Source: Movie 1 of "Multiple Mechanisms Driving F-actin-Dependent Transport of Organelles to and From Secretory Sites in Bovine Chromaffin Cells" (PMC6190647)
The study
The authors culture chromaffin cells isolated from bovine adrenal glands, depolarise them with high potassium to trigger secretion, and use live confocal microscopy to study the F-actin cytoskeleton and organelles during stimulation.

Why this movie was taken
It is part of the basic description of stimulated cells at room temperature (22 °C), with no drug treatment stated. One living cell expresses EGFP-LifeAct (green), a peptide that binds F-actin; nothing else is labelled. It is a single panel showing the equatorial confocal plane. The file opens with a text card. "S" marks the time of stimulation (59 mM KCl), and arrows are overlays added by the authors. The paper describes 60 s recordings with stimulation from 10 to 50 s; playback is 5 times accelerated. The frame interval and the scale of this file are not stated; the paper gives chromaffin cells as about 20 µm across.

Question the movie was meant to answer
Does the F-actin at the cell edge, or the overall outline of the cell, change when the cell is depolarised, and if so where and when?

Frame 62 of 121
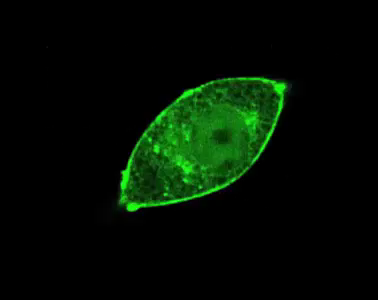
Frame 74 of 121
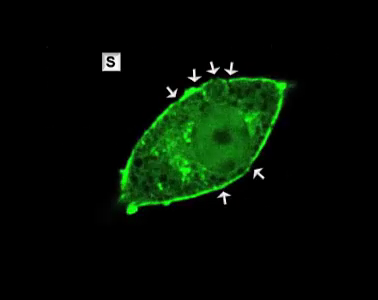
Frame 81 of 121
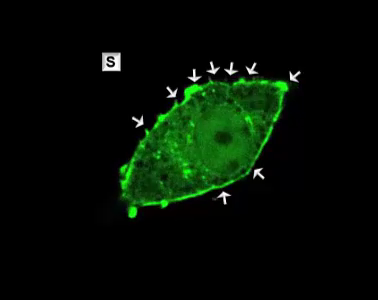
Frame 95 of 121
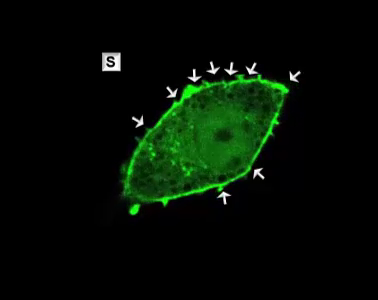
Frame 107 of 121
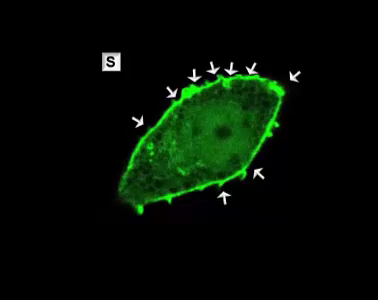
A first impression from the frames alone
The spikes may be points where membrane stays in place while the cortex draws inward, not outward protrusions. Seen: when the spikes are clearest (frames 83-95), the continuous cortex between the patch and the tip lies inside its resting line. The spike ends lie close, by eye, to where the smooth outline ran in frames 62-69. Several spikes have a thin dim stalk and a brighter flat end, and by frames 90-100 some look like a T or a short bar parallel to the edge with a dark gap beneath. The terminal stub behaves in a similar way: it barely moves while the cell end withdraws from it (frames 86-103). Inference: the cortex detaches or contracts inward and leaves F-actin-containing tethers or retraction fibres at anchored sites. The authors' 'expansion' events at these sites could then partly be local non-retraction. This differs from actin polymerisation pushing filopodia out and would change the mechanism.

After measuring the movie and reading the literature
Edge spikes: tips lag while cell edge sinks
In one depolarised chromaffin cell, 6 of 10 measured actin spikes end within about 0.1 µm of the old cell edge while the edge between them has sunk inward, but the other 4 reach further out, and what holds or pushes the spikes was not tested.

What cannot be tested here comes first: there is no membrane marker, adhesion label, z-stack or nucleator inhibitor, and 0 of 4 other movies examined gave a clean repeat. The claim is therefore limited to one cell.

The first reader suspected that the spikes on this depolarised chromaffin cell are places that stay put while the rest of the edge draws in. I measured the outer LifeAct edge along normals to the resting outline, masking the arrows. At rest the top edge is steady to 0.3 px (about 0.03 µm), and no spikes were detected.

After stimulation the edge sinks. The deepest top-edge stretches lie 4-6 px inside the resting line at frames 79-86, and spike-free cortex averages 2.5 px inward at frame 86. At that frame 6 of 10 spike tips lie within 1 px of the old outline, 4 lie beyond it and none inside; bases have a median of -4.2 px. From frame 76 to 86 base recession supplies 70-90% of mean spike length. Across nine detection settings the share at frames 83-86 stays at 65-88%, and nucleolus registration does not lower it materially. Overlays show the same.

The evidence against is substantial. The mean tip at frame 86 is +1.75 px, above zero. By frame 93, 7 of 11 tips lie beyond the line, and 5 of 11 still do after registration. The far-tip filament, a bottom process and spike A clearly exceed the outline, and spike A slides along it. The stub first moves outward. In Video 3 a spike lengthens over a nearly still edge. So retreat dominates early, and real extension also occurs.

The gaps between spikes are almost dark, so the membrane probably retreats with the cortex, against the idea of a stationary membrane. Cortex width and nucleolus contrast give no sign of gross defocus, but a change of plane is not excluded.

The paper shows this cell and plots expansions and retractions from the resting line or an internal point. Those plots are not undermined by one cell. In the passages read it does not separate spike tip from base. Its drug data implicate myosin II, at 30 °C and in domes; a review reports that myosin inhibition promotes cytoskeletal retraction. Cause stays open.

Retraction fibres exposed by a retreating edge are known in migrating cells, and stimulated filopodia are the reported alternative in neurosecretory cells. I rate this a new case of a known kind, of modest interest.

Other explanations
1. Outward filopodia. For: 4 of 10 tips beyond 1 px at frame 86, 7 of 11 at frame 93; far-tip filament, bottom process and spike A; one spike in Video 3; secretagogue-induced filopodia in PC12 cells cited in a review. Against: 6 of 10 early tips do not pass the line while bases recede. About 25% as the main cause; very likely for a minority of spikes.
2. Focal-plane or cell-height change revealing pre-existing basal processes. For: nucleolus match falls 0.99 to 0.37, perinuclear patch fades, dim halo at the far tip at rest, abrupt appearances (frame 84). Against: cortex width on the bottom and right stays 5-6 px, nucleolus contrast stays 0.37-0.47, edge gradient falls only from 51 to 42-45; local dents rather than uniform shrinkage. About 15%; needs a z-stack.
3. Drift. Explains part of the late top-edge excess, not the early recession on several sides. About 5%.

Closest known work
Nearest opened: PMC2910478 (passages): actin bundles called retraction fibres are left behind as a lamellipodium retracts, interconvert with filopodia, and can slide laterally. Same geometry; differs in being migrating cells over minutes, without secretory stimulus.
PMC6190647 (source, opened): same cell, expansions, retractions and myosin II dependence; spike tip and base not separated.
PMC5748413 (passages): cites secretagogue-elicited filopodia in PC12 cells (Papadopulos 2013), the outward alternative; a title search did not find the original, so it was not opened.
PMC3800816 (passages): actomyosin in neurosecretory cells; says myosin II inhibition promotes cytoskeletal retraction; passages do not describe lagging spikes.
PMC9786993 (found, not opened): migrasomes on retraction fibres.
Left as new: only the tip/base measurement in one depolarised chromaffin cell.

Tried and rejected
Drift as the whole cause: early recession occurs on several sides; nucleolus registration keeps a recession share of 68-97% at frames 83-86. Arrow overlays as spikes: masked by red channel; the fading arrows at frame 118 leak through and were not used. Cortex detaching inside a stationary membrane: gaps mostly near background. Area at threshold 90 leaks after frame 82 and was discarded. Nucleolus template fails after frame 102. Spike counts in Videos 3 and 4 too noisy. My earlier statement that corrected late tips lie at +1 to +1.6 px was too narrow; the fit gives +1.0 to +2.1 px.

